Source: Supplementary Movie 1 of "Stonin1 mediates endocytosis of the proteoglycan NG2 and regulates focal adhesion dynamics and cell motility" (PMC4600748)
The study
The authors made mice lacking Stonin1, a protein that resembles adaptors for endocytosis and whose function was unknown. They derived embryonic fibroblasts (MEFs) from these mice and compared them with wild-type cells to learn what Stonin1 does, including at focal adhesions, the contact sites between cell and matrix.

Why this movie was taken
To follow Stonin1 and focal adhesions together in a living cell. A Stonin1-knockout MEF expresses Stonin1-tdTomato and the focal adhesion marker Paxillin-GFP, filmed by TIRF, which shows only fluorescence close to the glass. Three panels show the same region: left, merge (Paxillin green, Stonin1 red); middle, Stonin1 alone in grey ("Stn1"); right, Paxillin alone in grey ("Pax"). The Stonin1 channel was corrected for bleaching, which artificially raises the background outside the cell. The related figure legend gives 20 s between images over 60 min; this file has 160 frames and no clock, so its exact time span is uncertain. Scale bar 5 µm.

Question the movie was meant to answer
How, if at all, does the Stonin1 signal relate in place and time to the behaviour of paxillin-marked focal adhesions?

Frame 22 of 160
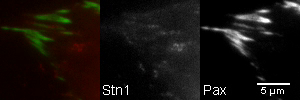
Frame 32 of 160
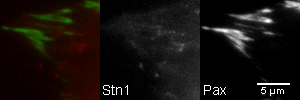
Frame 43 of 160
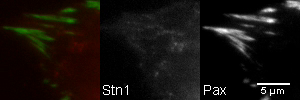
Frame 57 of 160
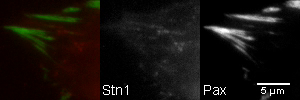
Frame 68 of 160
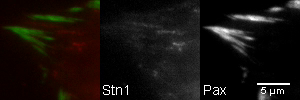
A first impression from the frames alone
Paxillin-to-Stonin1 exchange spreads along one adhesion from its outer end inward. Frames: paxillin goes first from the outer end of the inner streak. Stonin1 rises there first, then tightens into puncta and extends along the whole site as the last paxillin goes. The exchange takes tens of frames, so it is slow and spatially ordered. Inference: an exchange front may move along the adhesion, perhaps as tension drops from the outer end. Uniform disassembly would not give this order.

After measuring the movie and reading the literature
Paxillin leaves end-first; Stonin1 does not follow it
In two dissolving cell contacts paxillin is lost from the outer end inward, but in the only one with a Stonin1 signal strong enough to time, Stonin1 rises along the whole streak within about 8 frames while the paxillin edge takes about 41, so the proposed travelling exchange is not seen.

What speaks against a finding comes first. Only one adhesion in this movie gives usable Stonin1 timing, no other movie exists, and of eight places where paxillin was lost, only one, the region examined here, clearly gained Stonin1.

The first reader proposed that, as one adhesion dissolves from its outer end, Stonin1 follows paxillin inward as an exchange front. The streak is in fact two adhesions end to end, FA1 and FA2 in the paper. In both, paxillin does recede from the outer end; in FA2 the half-loss moves from frame 15 to 57, although FA2's faint innermost tail goes early too.

In FA2 Stonin1 rises while nearby cytoplasm and stable plaques stay flat or fall, so focus, bleach correction and bleed-through are unlikely. From outer to inner quarter it half-rises at about frames 22, 28, 30 and 29, against paxillin half-losses at 15, 27, 43 and 56. The Stonin1 delay is 8 frames (2-16), not the 41 that a locked front requires. A front with the amplitude I assumed would have been detected, and adding a later step tied to paxillin loss does not help. The reader was right that the outer end leads slightly; partial coupling of a quarter fits about as well as none, and a residual correlation of -0.15 hints at some local coupling.

FA1 does not confirm my reading. Four of six segments gain too little Stonin1 to time; its outer segment gains Stonin1 late and its inner end early, the reverse of the proposal and not synchronous. The formal test there is undecided. Some onset times also shift with smoothing, plateau window or a one-pixel row change. A Stonin1 structure lying beside FA2 cannot be excluded.

Seen, then: end-first paxillin loss in two of two streaks, and a broad, persistent Stonin1 rise in one. Untested: cause, tension, and whether an integrin scaffold stays behind.

The source paper reports the replacement for these very adhesions, as whole-adhesion averages (Fig. 2d-f). Its Fig. 2c strip, by eye, shows Stonin1 lengthening from one end in another adhesion, so ordered exchange may occur there. Figs 1, 3, 5 and Supplementary Fig. 3 add nothing on order. The nearest paper, PMC10920918, states that sliding adhesions lose paxillin distally while the remaining scaffold progressively acquires Stonin1. The general idea is therefore published, and the clearest adhesion here does not show its Stonin1 half. What is left is a weak lead: Stonin1 may precede paxillin loss in the inner half of one adhesion.

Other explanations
(1) Coupled exchange front (first reader). For: paxillin order; outer FA2 Stonin1 leads by 8 frames (2-16); the Fig. 2c strip of another adhesion, by eye, shows Stonin1 starting at one end and lengthening. Against: 8 frames where 41 are needed, front test, no late locked component, FA1 outer segment late. About 15%.

(2) A Stonin1 structure beside the adhesion, or a channel offset (ridge about 1 px, 0.15 um, to one side), whose brightening is unrelated to local paxillin. Not excluded at this resolution; the 1-of-8 count fits it too. About 15%.

(3) Unmasking as the dense plaque leaves. For: Stonin1 dim under bright plaques. Against: rises at x66-74 with paxillin at 81-83% (y 31-32); seven other paxillin-loss sites show no clear gain. About 7%.

(4) Focus, bleach correction, bleed-through. Against: flat or falling controls. Under 3%.

(5) Tension falling from the outer end: a cause, untested here and compatible with (1) or the best explanation. KANK1-driven sliding is instead preceded by higher traction (PMC11217342).

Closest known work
PMC10920918 (opened at passages; figures not viewed), 2024. Same: paxillin progressively replaced by Stonin1; in sliding adhesions paxillin is lost from the distal end while the alphaVbeta5 scaffold stays and 'became progressively associated with stonin1'; kymographs (Fig. 5b, 5f) and mean profiles of 36 adhesions (Fig. 5d). Differs: C2C12 myoblasts, endogenous EGFP-Stonin1, the distal-end case becomes a retraction fibre, recruitment called simultaneous; searches for a lead before paxillin loss found none in the text. Left as new: only a possible Stonin1 lead in the inner half of one adhesion.

PMC4600748 (source, opened at passages): whole-adhesion anticorrelation in this movie.

PMC4846324 (opened at passages): low traction lets Dab2 bind integrin-beta3 clusters; different adaptor, no order.

PMC11217342 (opened at passages): KANK1-driven centripetal sliding; no Stonin1 in passages read.

PMC12494029 (search entry only): traction and FAK waves, not adaptor exchange.

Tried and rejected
Per-column sigmoid fits: intervals too wide. Rank correlation of onsets across all FA2 columns, including non-rising ones: unreliable, not used; for the record x against Stonin1 onset was +0.60 and paxillin against Stonin1 -0.63. Residual paxillin/Stonin1 correlation after removing the common time course: FA2 -0.15 (time-shift null 5-95% -0.11 to +0.17, so slightly outside, which favours some local coupling; just at the spatial null, -0.146), FA1 -0.04 (inside); no sharp lag. Partial locking of 0.25 fits FA2 about as well as none (91498 against 91572); FA1 fits best at 0.75. Two-component model: no support for a late locked step. Generality over 8 sites: 1 gains. Not measured: haze-to-puncta tightening; Fig. 2c strip judged by eye only.

